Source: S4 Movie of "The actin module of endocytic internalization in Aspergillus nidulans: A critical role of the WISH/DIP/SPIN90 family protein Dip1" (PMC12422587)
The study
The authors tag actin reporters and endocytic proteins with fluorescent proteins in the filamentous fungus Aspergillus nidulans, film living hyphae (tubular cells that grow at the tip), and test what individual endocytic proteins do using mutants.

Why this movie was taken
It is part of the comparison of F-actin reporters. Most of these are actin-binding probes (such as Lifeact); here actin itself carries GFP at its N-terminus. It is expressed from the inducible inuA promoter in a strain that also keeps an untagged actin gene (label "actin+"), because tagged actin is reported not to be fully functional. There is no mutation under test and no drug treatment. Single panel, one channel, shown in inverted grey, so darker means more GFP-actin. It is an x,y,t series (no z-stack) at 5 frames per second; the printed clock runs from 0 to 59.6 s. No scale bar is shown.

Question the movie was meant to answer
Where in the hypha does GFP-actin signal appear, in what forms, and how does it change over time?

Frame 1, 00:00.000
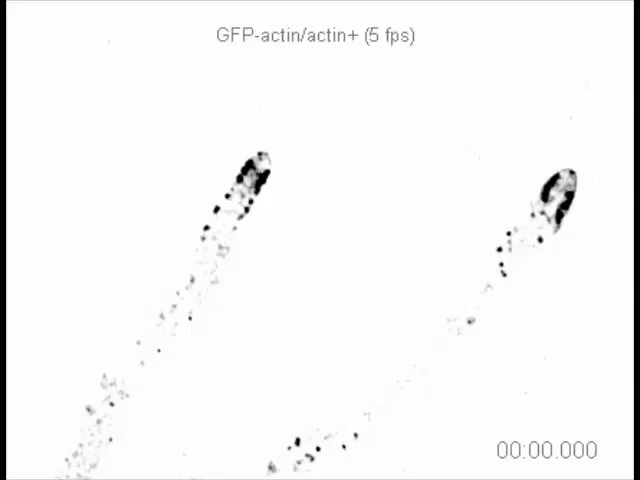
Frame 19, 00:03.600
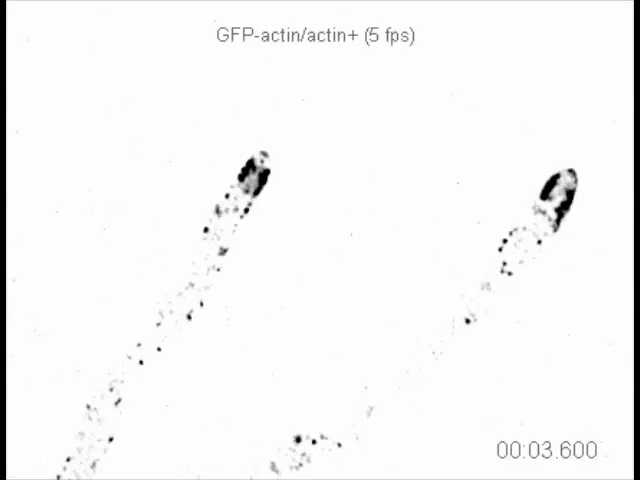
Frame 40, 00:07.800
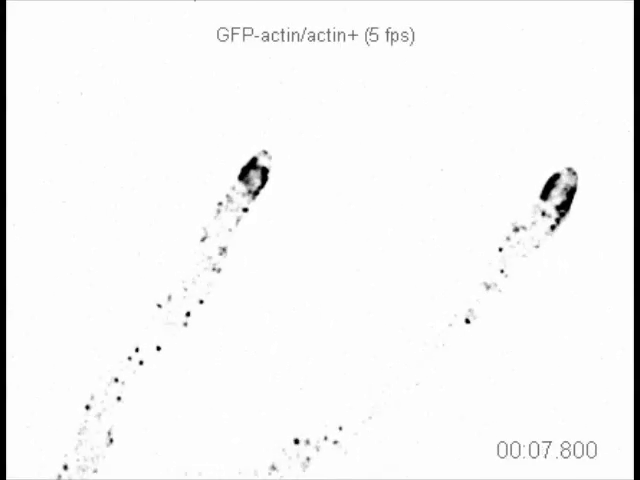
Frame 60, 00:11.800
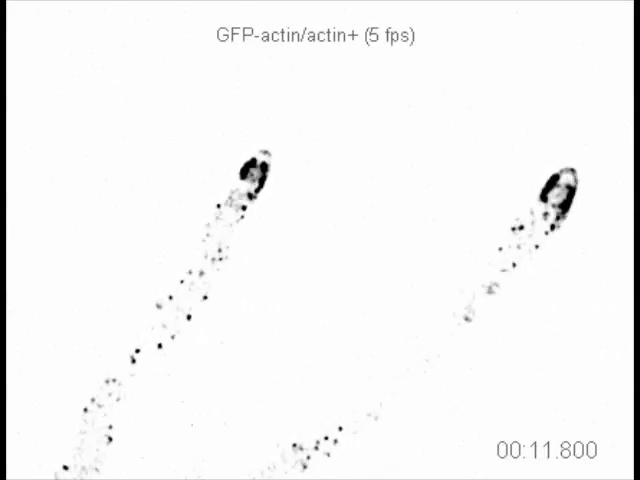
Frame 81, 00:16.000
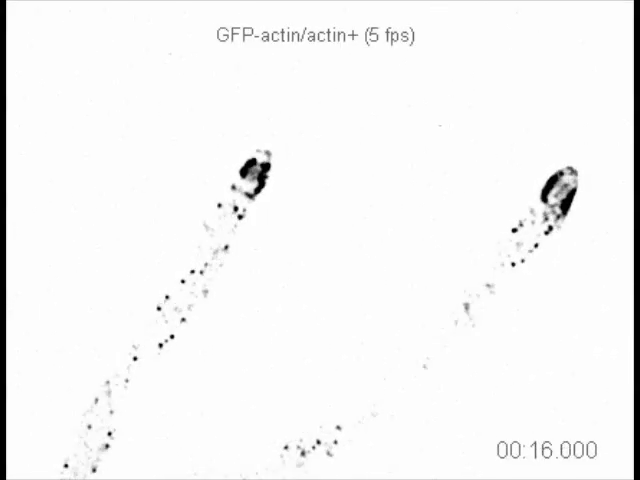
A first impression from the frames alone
Two fixed cortical positions behind the collar are occupied again and again by separate actin patches. Seen: a strong patch sits on this flank at 0 to about 4.6 s and leaves. A faint spot is back from about 17 s and becomes a large patch by 21.6 s, which breaks up around 32-33 s. From about 34 s a patch stands roughly a quarter of a hyphal width farther back, at nearly the spot used at 0-4.6 s, and it stays until about 46 s, when it slides away. From about 52-54 s two puncta stand at almost the same two positions, and the rear one lasts to the end. The agreement is about a tenth of a hyphal width or better by eye. Known: endocytic patches are often treated as single-use assemblies, although preferred sites have been proposed in some cells. Inference: long-lived cortical landmarks such as a persistent coat, an eisosome-like domain or a wall feature may re-nucleate actin. The earlier notes raise recurrence only for the other hypha. Chance is a real alternative, because patches seen in profile are confined to a line.

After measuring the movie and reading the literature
Actin patches returning near old cortical spots
In a growing fungal thread, actin patches formed near earlier patch positions somewhat more often than crowding predicts in two of four wild-type movies or panels, but the two "fixed" spots singled out here match only loosely and nothing shows a landmark causes it.

The test this claim needs, a coat or wall marker filmed together with actin, cannot be run on these movies, so the cause is untested. What can be tested is whether patches return to vacated positions more often than chance.

Endocytic actin patches in hyphae assemble at the cortex, stay still for some seconds, then move away and vanish. On the flank named by the first reader the described sequence is broadly present. At the rear, one patch stands until about 4.6 s and slides away, another stands from about 34 to 46 s, a third to the end. But the first two differ by 2-2.5 px, more than centroid scatter, and the last two hand over without a dark gap. At the front, the later punctum appears at 45.6 s and drifts 3.5 px. 'Two fixed positions' is therefore too strong. Other places on that flank recur more cleanly, one within half a pixel after a 20 s gap.

On this flank 8 of 23 births fell within 1.5 px of a vacated position, against 4.5 expected (p=0.058); among longer-lived patches 7 of 17 against 2.7 (p=0.014), on a flank chosen by eye. The opposite flank gave 4 of 18 against 3.1. Six flanks gave 14 close pairs against 7.4 (p=0.015), but 7 against 5.0 without the chosen flank, and 18 against 15.0 when shorter tracks are kept. The test's false-positive rate was 2-3% for main-movie layouts, but it would detect 20% reuse only half the time there. Absence in small movies is thus weak evidence.

In the larger Lifeact movie S5, one hypha, 98 pairs were found against 65, on both flanks, and the excess remains at gaps longer than 50 file-seconds; a shared pixel lattice does not account for it. Simulated 20% reuse gives about 87 pairs. ArpC1-GFP in S22 (12 against 12.2) and the S17 wild-type (5 against 4.5) and fimA (1 against 2.0) hyphae show none.

Inference: crowding explains most of the named coincidence. A weak preference for used cortex is plausible in some hyphae, but narrow hot stretches would look the same. A landmark is speculation; budding-yeast work places endocytosis outside eisosome and ER-covered zones.

The source paper's Figs 1, 3 and S3 and the passages read show where patches are and how long they last, not whether positions are reused. The decisive experiment is SlaB filmed with actin for several minutes, with flanks and thresholds fixed beforehand.

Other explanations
1. A site that never fully lost actin (seen: residual signal at the C-E handover and front site). Against: A visibly slides off and the rear site darkens to 33-39 at 12-14 s. About 25% for the C-E pair.
2. Persistent coat or eisosome-like mark (inference). For: S5 reuse over long gaps. Against: no marker imaged; none in S22 or S17; in budding yeast endocytosis lies outside the eisosome domain. About 15%.
3. Uneven patch density along the cortex, or ER-free windows. For: S5 crowding near s=120-150. The jitter null removes structure finer than about 8 units, so narrow hot stretches and true reuse are not distinguished. About 30%.
4. Track fragments counted as reuse: limited by merging breaks <2 s and gaps >=5-10 s; S5 excess persists at >=50 s. About 5%.
5. Pixel or compression lattice: not supported by cross-flank control; independent-track lattice strengths mostly near the expected 0.10-0.11, largest 0.23. About 5%.
6. Drift, splices, repeated frames: none repeated in the main movie; total signal left 439-465, right rises about 13% at most; collar window moves about 8-9 px by growth, while s=17.5 and 102 positions return unchanged. <5%.

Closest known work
PMC3322162 (opened at matching passages), the nearest: in budding yeast, Ede1-marked endocytic events avoid cortical-ER-covered and MCC/eisosome zones and are otherwise random. Same: the cortex biases where endocytosis starts. Differs: organism, marker, zone-level bias rather than return to one spot. Left as new: a count of return to within about 0.05 hyphal width in A. nidulans, in one S5 hypha and suggestively in the main movie.
PMC12422587 (source; passages and Figs 1, 3, S3 opened): same patches, lifetimes not positions.
PMC5338921 (A. nidulans AP-2; search abstract only): endocytic proteins in the collar; no reuse in abstract.
PMC2731173 (coated pits vs plaques; search abstract only): long-lived clathrin structures in animal cells.
From memory, not retrieved: mammalian clathrin hotspots; old patch fragments seeding new patches in fission yeast.

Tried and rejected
The >=5 s filter was chosen after the all-track tests were weaker; many thresholds tried, no multiplicity correction; the L flank was preselected by eye. Main six flanks, all tracks >=3 s: 18 vs 15.0, p=0.26; birth test, all tracks: 26 of 93 vs 24.4, p=0.38. A uniform null gives smaller p (S22 p=0.013 at 2.5 units) but ignores the density gradient, so it was not used. 2D tracking fragmented more. Phase correlation including the collar measured growth, not drift. First lattice test repeated localisations of the same patch, so was replaced. S18 not quantified: disorganised mutant tip, few flank patches.

